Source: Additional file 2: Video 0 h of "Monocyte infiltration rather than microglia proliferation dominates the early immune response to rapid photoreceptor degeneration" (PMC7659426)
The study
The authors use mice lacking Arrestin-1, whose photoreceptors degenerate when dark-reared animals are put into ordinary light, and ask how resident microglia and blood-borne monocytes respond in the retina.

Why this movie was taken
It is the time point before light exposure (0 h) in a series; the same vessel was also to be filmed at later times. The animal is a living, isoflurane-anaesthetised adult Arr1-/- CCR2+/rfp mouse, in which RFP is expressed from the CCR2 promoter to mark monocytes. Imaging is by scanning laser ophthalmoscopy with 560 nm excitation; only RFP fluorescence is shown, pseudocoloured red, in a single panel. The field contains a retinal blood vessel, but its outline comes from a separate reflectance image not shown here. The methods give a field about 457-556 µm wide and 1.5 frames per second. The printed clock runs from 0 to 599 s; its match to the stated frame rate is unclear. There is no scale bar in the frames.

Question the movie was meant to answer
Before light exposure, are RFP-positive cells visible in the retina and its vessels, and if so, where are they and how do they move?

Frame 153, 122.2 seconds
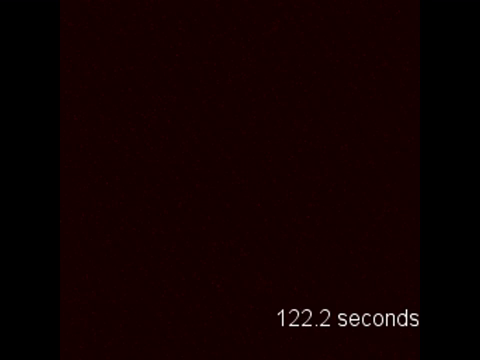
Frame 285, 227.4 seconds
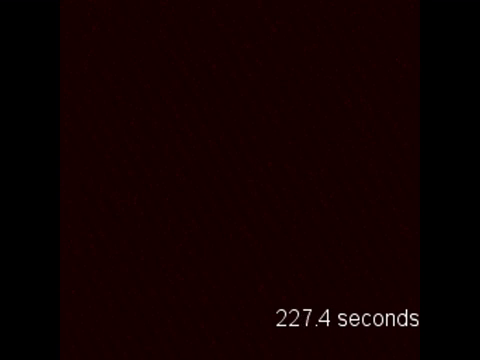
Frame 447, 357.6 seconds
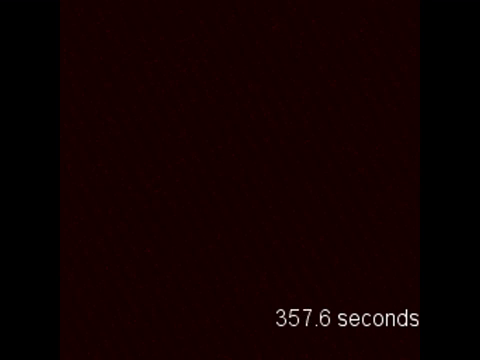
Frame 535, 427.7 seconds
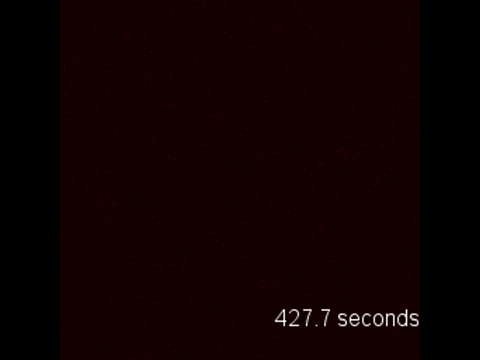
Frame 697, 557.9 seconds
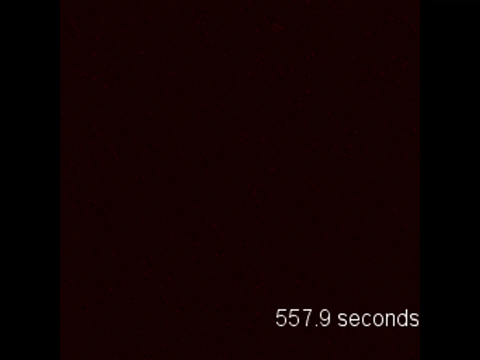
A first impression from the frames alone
One faint cell-sized source crawls at about 4 µm per minute in an undamaged retina. In the interval averages recorded in the notes, this source shifts 29 to 36 µm overall while its neighbour over the vessel and four other sources hold still, so eye drift cannot explain it. The single frames shown here are too noisy to follow it, so the claim rests on those averages. The pace is slower than that reported for patrolling monocytes elsewhere. It could be a dim CCR2-positive monocyte or lymphocyte, a perivascular macrophage, or a motile autofluorescent cell. Motile cells at a supposedly quiet vessel would matter for a baseline that is meant to be empty. Identity and depth are unknown.

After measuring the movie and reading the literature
One faint spot creeps in a quiet retina
Before any light damage, one of nine very faint cell-sized spots creeps towards the edge of a retinal blood vessel over the ten-minute movie, probably a slow immune cell like those already described beside vessels in healthy mouse retina, but what it is was not tested.

Three tests that would settle what this is cannot be run: there is no RFP-negative animal, no depth or vessel dye, and no second baseline movie. The claim is therefore about one spot in one movie.

Before light exposure the paper reports only fleeting RFP+ signal in the vessel, and its 0 h panel is black. Averaging the movie reveals nine fitted faint spots, and a dark diagonal band that matches the vessel in the reflectance image.

One of the nine moves. In fifteen separate averages it follows a shallow arc from (191,148) to (169,145), while its close neighbour and the bright references do not travel. Interleaved halves of the data give the same path to about 1 px, and the bootstrap shift is 20.1 +/- 0.75 px. One moving source fits better than two fading fixed ones, and a path search scores 86.8 against a noise maximum of 39.5. Drift, linked noise and blinking are rejected. The weak points are two late bins with z about 4, where the neighbour fit is also unstable, and one dimming spot that ends 3-6 px from its start.

The first reader's distance is right: 31-37 um net by the Methods scale. The speed is less certain. The printed clock gives 3.8-4.6 um/min; the stated frame rate and the Fig. 2a bar push it up to 8.8. 'Slower than patrolling monocytes' is thus unsupported. The position, ending just outside the vessel edge, is approximate.

The best explanation is a leukocyte crawling beside the vessel. That it is a cell is inferred; that it is RFP+, what type it is, whether it is outside the lumen and why it moves are untested. Two studies with this reporter saw no RFP+ cells in control retina, which favours an autofluorescent resident cell, although one rare dim cell could be missed. The 24 h and 48 h movies do not decide it: they are inflamed, drift, and have uncertain relative scale.

There is a clear precedent. In healthy mice, motile CX3CR1+ cells moved exclusively in the perivascular space of main retinal vessels, and resident immune cells are seen in healthy retina without labels. What remains new is a single example in this reporter channel and strain. It is a new case of a known kind, and of practical interest mainly because averaging shows that this 0 h baseline is not empty. A reporter-negative littermate, averaged the same way, would be the deciding control.

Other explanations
Eye drift: excluded, the neighbour 15-20 px away and the bright references do not travel; <1%. Linked noise peaks: excluded by independent halves and the shuffle score; about 1%. Two fixed spots fading oppositely: worse fit and no intermediate positions, tested on a coarse grid only; about 2%. Compression artefact: unlikely to make a smooth track reproduced in interleaved halves, but raw data are not available; about 2%. Autofluorescent motile resident cell (perivascular macrophage, hyalocyte, microglia): NOT excluded, and favoured by RFP-free control retinas in print; about 35%. Crawling inside an unseen capillary: NOT excluded; about 20%. Cell or debris in the vitreous over the retina: NOT excluded, no depth; about 5%. Identity and place rivals overlap, so they do not sum to one.

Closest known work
NEAREST: PMC5179567 (opened), two-photon retina, CX3CR1-EGFP mice: the cells displaced >10 um moved exclusively in the perivascular space of main retinal vessels, in healthy controls too (9.55 +/- 2.63 um/min; 2 healthy controls). Same: slow cell by a main vessel without injury. Differs: reporter, labelled vessels, and probably faster. What is left as new: one example in the CCR2-RFP channel of a dark-reared Arr1-/- mouse. 
PMC7556865 (opened): label-free AOSLO; baseline 28.9 +/- 34.1 cells/mm2, resident cells in healthy retina; not CCR2. 
PMC12283074 (opened): rare neutrophil stalls in healthy capillaries, no rolling or crawling in large vessels; other cell type. 
PMC4603985 (opened) and PMC13638628 (opened): no RFP+ cells in control retinas with the Ccr2-RFP reporter; against an RFP+ reading. 
PMC9733026 (opened): about 40 T cells and 100-200 CD11c-GFPhi cells per quiescent retina; counts only. 
PMC11473146 (opened): perivascular macrophages reside on postcapillary venules; no motility passage found.

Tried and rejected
First path search was swamped by the timestamp and field edge; repeated with masks. Simple linking at 0 h found no second convincing mover: 6 tracks last all 15 bins, of which 1 moves by about 20 px; most shorter ones sit on the mask edges. Vessel-edge profiles were noisy. Speed comparison with 24 h and 48 h rejected as evidence: at 24 h common drift is about 43 px and may include real upstream cell motion; at 48 h the median is 2.7 px/min raw, 2.0 corrected, against 2.6 net here, but the Fig. 2 scale bars differ between panels, so equal pixel speeds need not be equal um speeds. Searches for baseline CCR2-RFP motility in retina found none, which is not proof of absence.

